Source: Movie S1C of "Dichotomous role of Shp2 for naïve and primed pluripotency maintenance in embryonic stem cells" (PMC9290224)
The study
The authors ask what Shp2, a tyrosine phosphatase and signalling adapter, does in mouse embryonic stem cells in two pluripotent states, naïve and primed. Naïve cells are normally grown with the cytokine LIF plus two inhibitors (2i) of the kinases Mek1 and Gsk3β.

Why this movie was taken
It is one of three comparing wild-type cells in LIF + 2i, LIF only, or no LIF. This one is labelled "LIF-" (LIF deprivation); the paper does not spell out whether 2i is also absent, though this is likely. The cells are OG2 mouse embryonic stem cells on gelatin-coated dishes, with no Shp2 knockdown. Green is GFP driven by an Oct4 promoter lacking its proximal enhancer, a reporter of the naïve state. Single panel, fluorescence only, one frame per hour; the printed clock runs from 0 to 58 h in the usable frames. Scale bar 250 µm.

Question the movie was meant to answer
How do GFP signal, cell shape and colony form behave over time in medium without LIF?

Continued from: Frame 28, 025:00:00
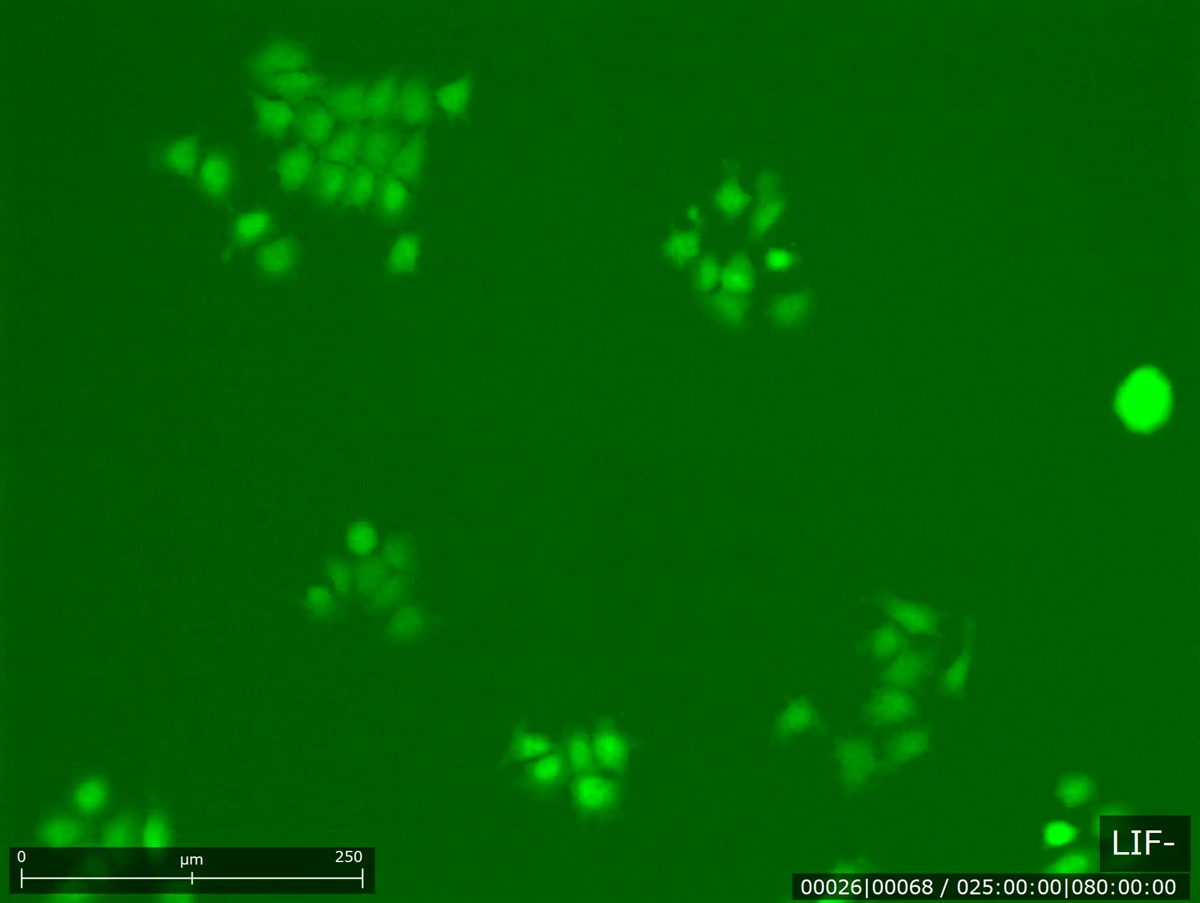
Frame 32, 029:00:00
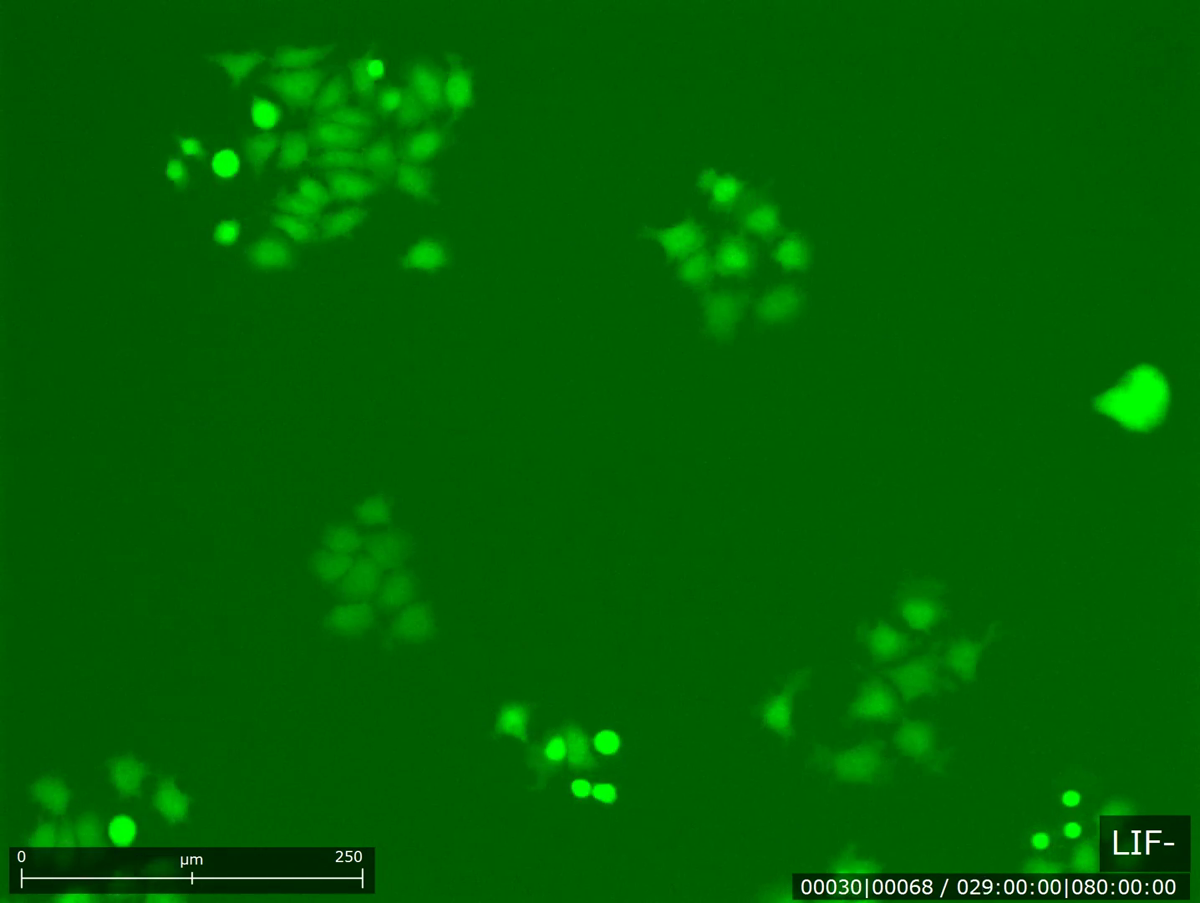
The stem cells are passing through a burst of divisions while every group keeps the naïve reporter. In the top colony, four cells had rounded by 26 h; one below its left edge became two elongated daughters by 27 h, one trailing a thin process. More divisions followed, raising the colony from roughly 25 cells to just over 30. Beside it, the outer cell of the left pair has split into two small cells and its neighbour is now a large sphere, probably mitotic. In the lower-central group, a sphere at 28 h is now a touching doublet. The lower-right group still has eight cells, so cycling is not synchronous across clones.

The right-hand dome pushed out a pointed protrusion that has persisted since about 26–27 h, making my non-viable alternative unlikely; at least one cell there is alive and beginning to spread.

Left of centre, the sphere had given way to two cells by 26 h, confirming mitosis, and its daughters flattened by 27 h. The clone now has eight cells that all but abut, so sisters here settled in contact. They are the dimmest clone, from flatness or perhaps lower reporter expression. With the upper-central cells also closer, LIF withdrawal has not simply scattered every colony.

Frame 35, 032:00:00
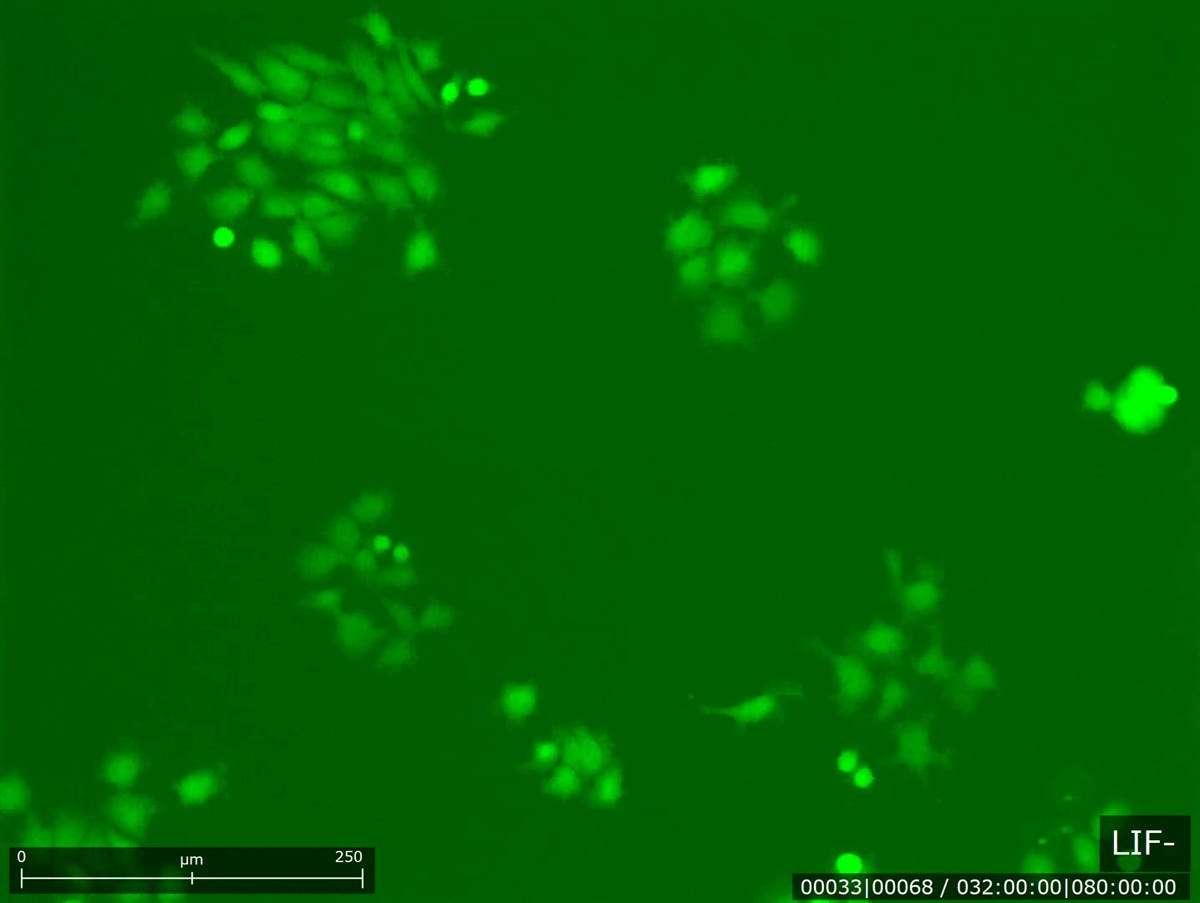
The stem cells continue dividing, and the lower-right group has joined in, rising from eight to about 11. One of its cells went from flat to a touching doublet within an hour, so mitosis is brief. Left of centre, divisions took the clone from eight to about 12 and opened gaps among its lower cells, so that closeness was temporary. In the top colony the spheres split and their daughters respread, many as spindles. One margin cell, however, has stayed rounded for at least three hours, suggesting delayed mitosis, failed reattachment or early death.

Cells are now also being lost. In the lower-central group, a sphere of about 19 µm had broken into unequal bright bodies at 30 h and was gone by 31 h, as apoptosis would produce, perhaps from weakened survival signalling. Near the label, three small rounded cells present through 30 h were gone by 31 h, leaving dim specks, by apoptotic breakup or detachment.

The right-hand dome has become lobed, with a cell now nearly separate at its pointed side and a small sphere opposite, supporting a living, loosening colony. The leftmost lower-right cell has stretched to roughly 70–80 µm between process tips. Surviving cells in every group still carry the naïve reporter, so shape and cohesion are changing before any clear GFP loss.

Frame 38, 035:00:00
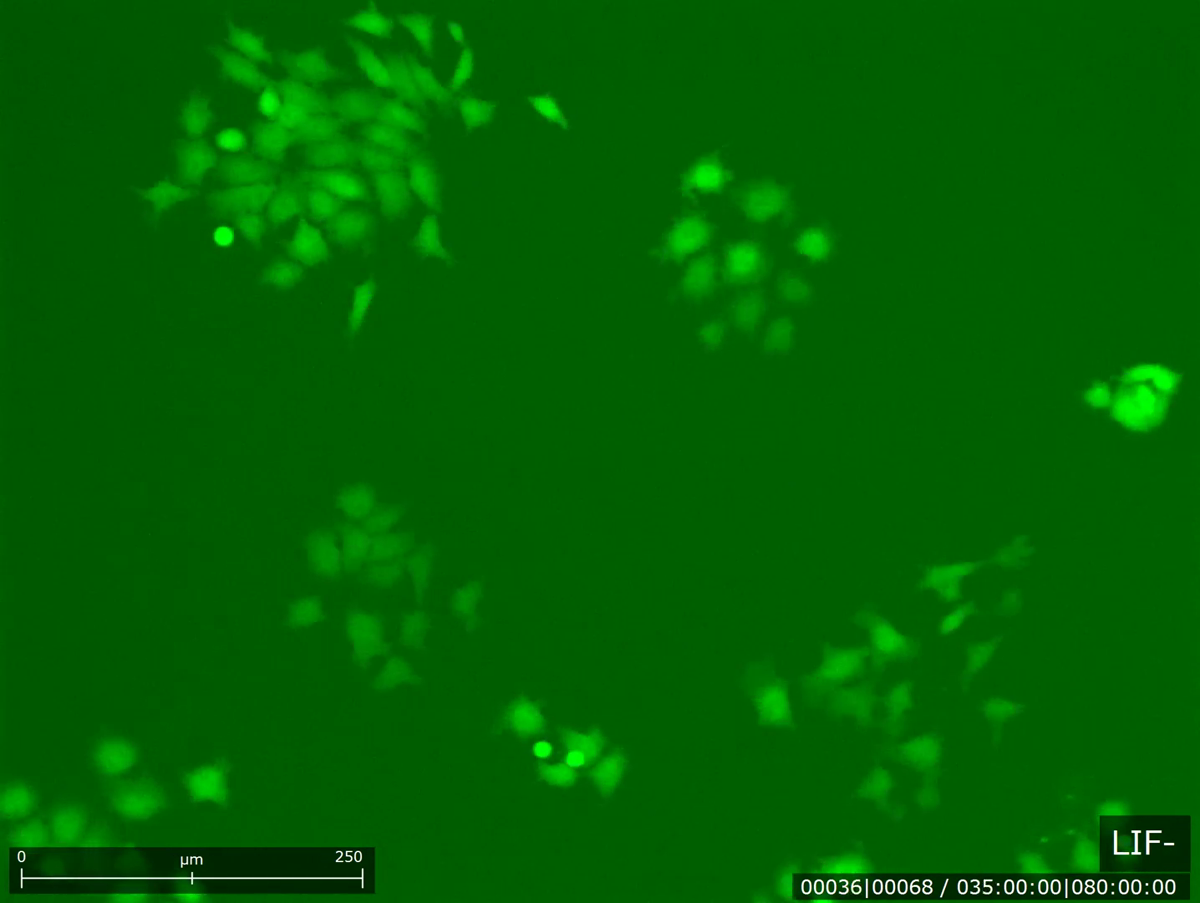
The stem cells keep dividing, and more daughters now end up apart, so colony cohesion is weakening while the naïve reporter persists. In the lower-right group, the earlier doublet respread, then a right-hand cell rounded at 33 h and had apparently split by 34 h. About 14 or 15 cells are now strung out with wide gaps, the outermost thin and faint, although that rounded cell was bright two hours ago. Thinning therefore remains the simplest reason for the dimness.

A rounded cell below the top colony became two elongated cells by 34 h, one now a detached spindle; another lies beyond the right margin. Mitotic release of adhesions may give cells with weakened cadherin contacts a chance to leave. The upper-central group rose from about eight to ten cells yet stayed clustered.

The margin sphere, unchanged for at least six hours, is unlikely to be in normal mitosis; arrest or death is likelier. On the right-hand dome, the small sphere has given way to a crescent along its edge, now separated by a gap, probably from cells spreading and loosening.

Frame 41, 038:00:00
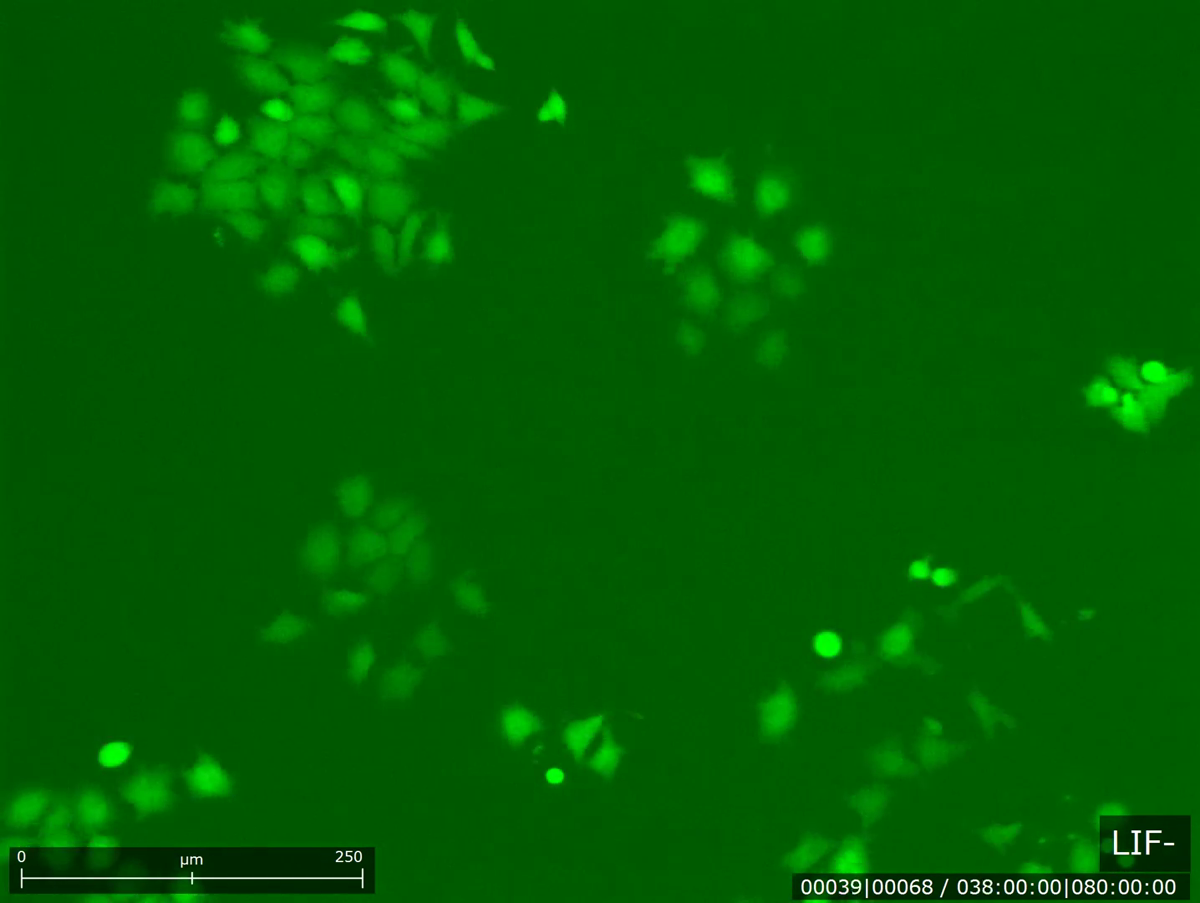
The stem cells are now both multiplying and dying while the last compact colony opens. The right-hand dome loosened within about two hours into a flatter patch of distinguishable cells, one or two rounded and possibly mitotic. It therefore followed the other colonies late, probably as substrate adhesion and protrusion gained on cadherin-based compaction.

The top colony's margin sphere, about 15 µm wide and long unchanged, disappeared by 37 h, leaving faint specks. That supports death over mitotic arrest. In the lower-central group, two similar spheres vanished in turn beside small debris, while a lower cell apparently shrank into a new sphere about 13 µm across; apoptosis is likely, perhaps from weakened survival signalling.

Division continues in the lower-right group: a doublet respread between 36 and 37 h, and another has formed beside a sphere about 20 µm across, probably mitotic. The upper-central clone stays at about ten cells. Surviving cells in every group retain the naïve reporter.

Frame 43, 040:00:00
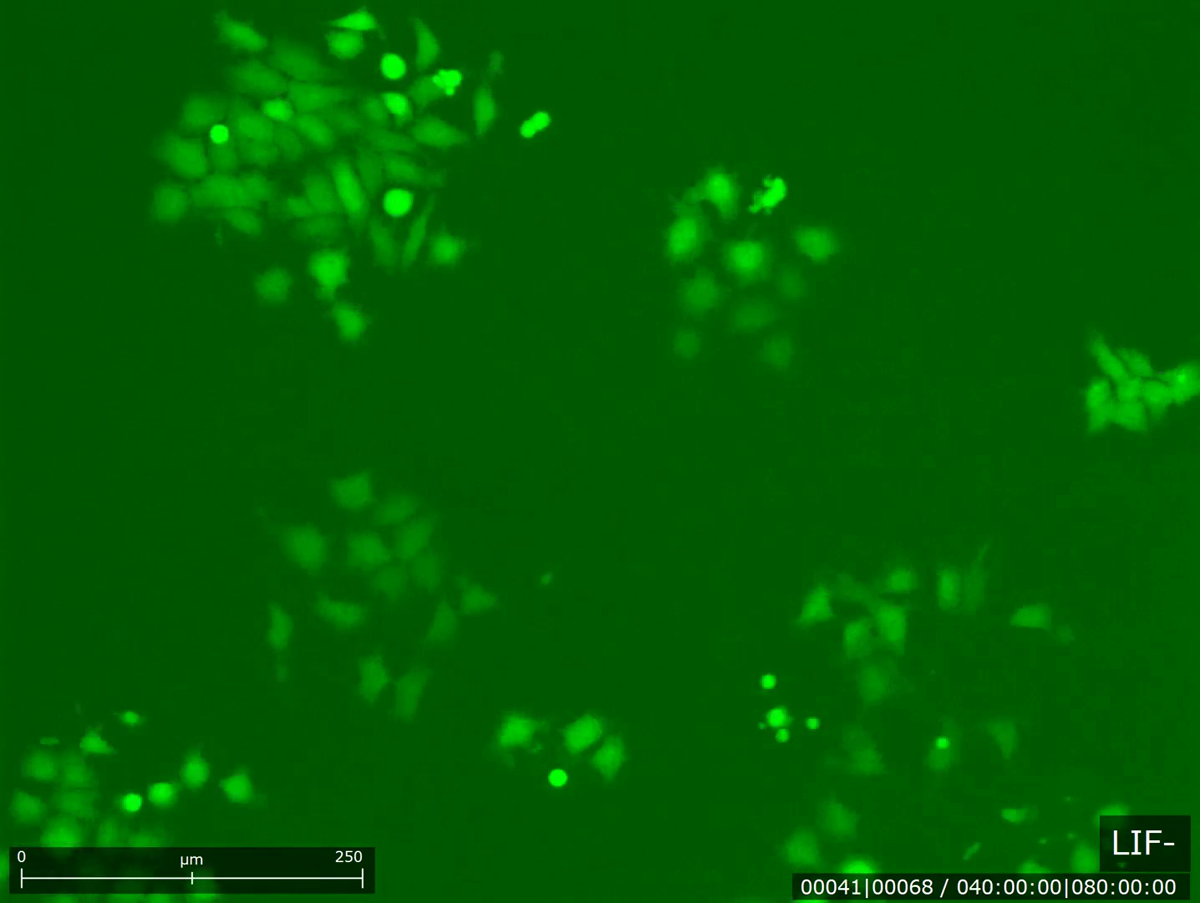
The stem cells are dying and dividing side by side, and rounding can lead to either. The upper-right cell of the upper-central clone became a smooth sphere at 39 h, then a lumpy cluster of blebs by 40 h. The leftmost lower-right cell rounded by 39 h and an hour later is about five unequal bodies. Both look like apoptosis, with caspase-driven actomyosin contraction breaking up the cell; death during failed mitosis could look similar. So a smooth sphere alone is weaker evidence of mitosis than I implied. Lost LIF-Stat3 survival signalling may contribute, but the control is needed. The fragments stay bright, so GFP intensity does not report viability.

Division succeeded elsewhere: the lower-right doublet respread, its neighbouring sphere gave way to apparent daughters, and a lower-left sphere seen at 39 h became two cells. The right-hand patch's spheres are gone and its cells are flatter, completing its loosening. The small lower-central sphere remains unchanged, favouring death. Surviving cells keep the naïve reporter.

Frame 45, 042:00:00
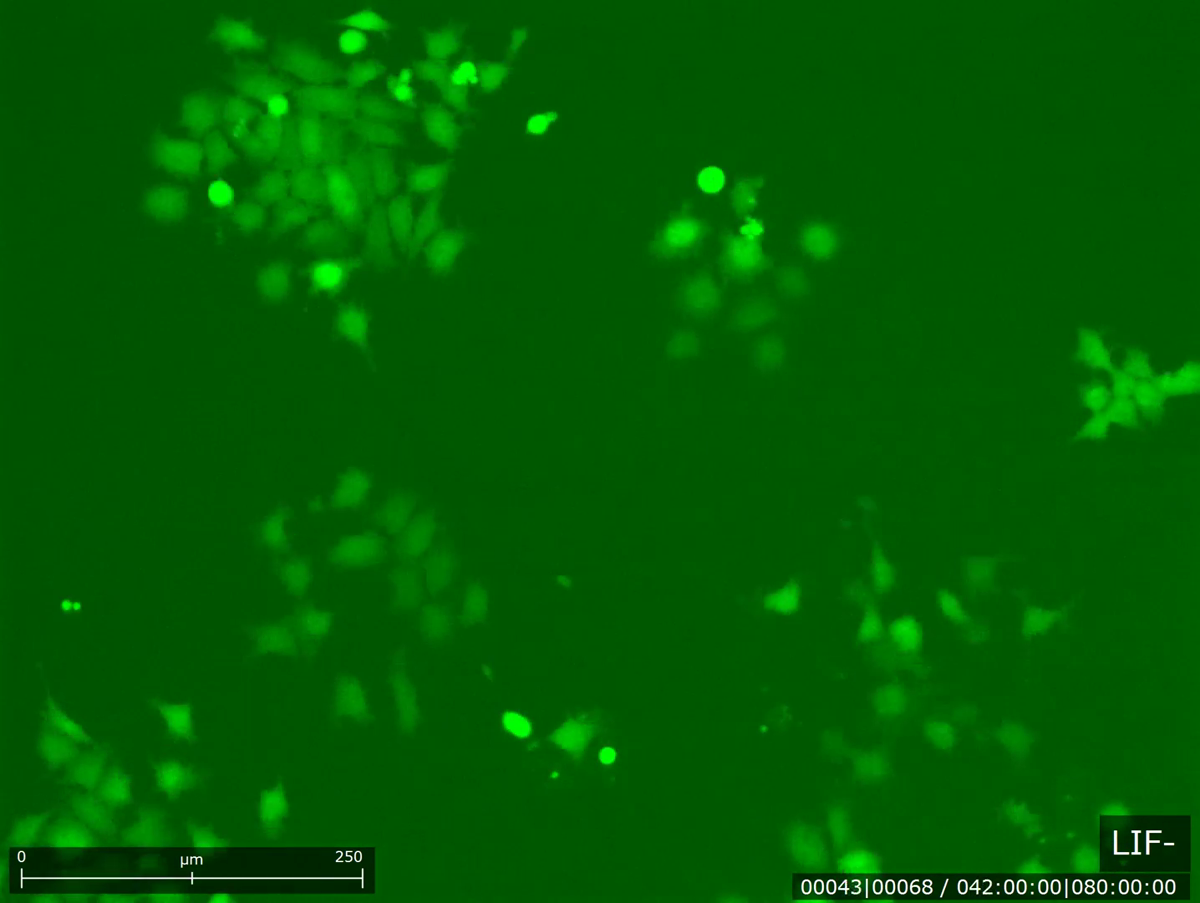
The stem cells are still turning over by both division and death, and the clearest division comes in the dimmest clone. Left of centre, a flat, faint cell at the left edge became a bright touching doublet by 41 h and two separated, respread daughters by 42 h. Both are faint again, so rounding concentrated the reporter without any lasting rise. The lower-left pair also respread, supporting the division I inferred.

Elsewhere cells are being lost. In the top colony, a small sphere near the left edge apparently became a cluster of bodies by 41 h and then only specks, as apoptosis would produce. The lower-right fragments have almost vanished too, through detachment or loss of GFP. The lower-central clone is down to one spread cell: its right-hand cell shrank to a sphere about 13 µm across, probably dying, and its left-hand cell rounded and is now oval, either mitotic or dying. The upper-central clone's new 20 µm sphere is equally ambiguous. Surviving spread cells keep the naïve reporter.

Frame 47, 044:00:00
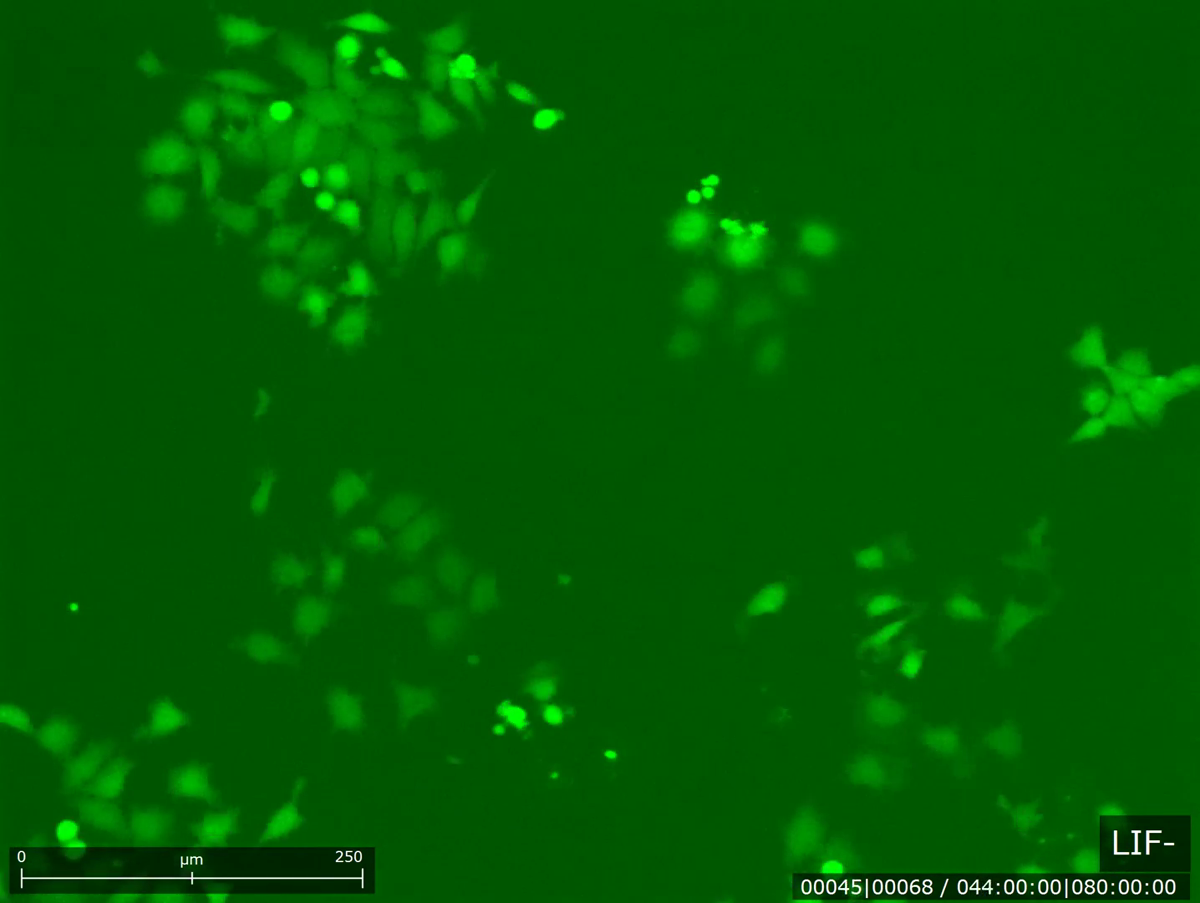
The stem cells pass through another wave of divisions, alongside deaths that settle several ambiguous spheres. In the top colony, a bright lower-margin cell became a touching doublet by 43 h and two pointed, respreading daughters by 44 h. A right-hand cell went from flat to paired spheres to two respread cells over the same two hours. Two central cells rounded at 43 h and have apparently become four, so many cells still cycle nearly two days in. The lower-right group also produced a doublet that respread.

The upper-central sphere broke into scattered bodies by 43 h, and the lower-central oval is now a blebbed cluster, both probably apoptotic. The neighbouring 13 µm sphere shrank to a speck, supporting death. Yet that clone's last spread cell apparently divided, with one daughter respreading.

Above the clone left of centre, faint slivers appeared by 43 h and one persists, perhaps tips of long processes or very thin cells. Surviving cells keep the naïve reporter.

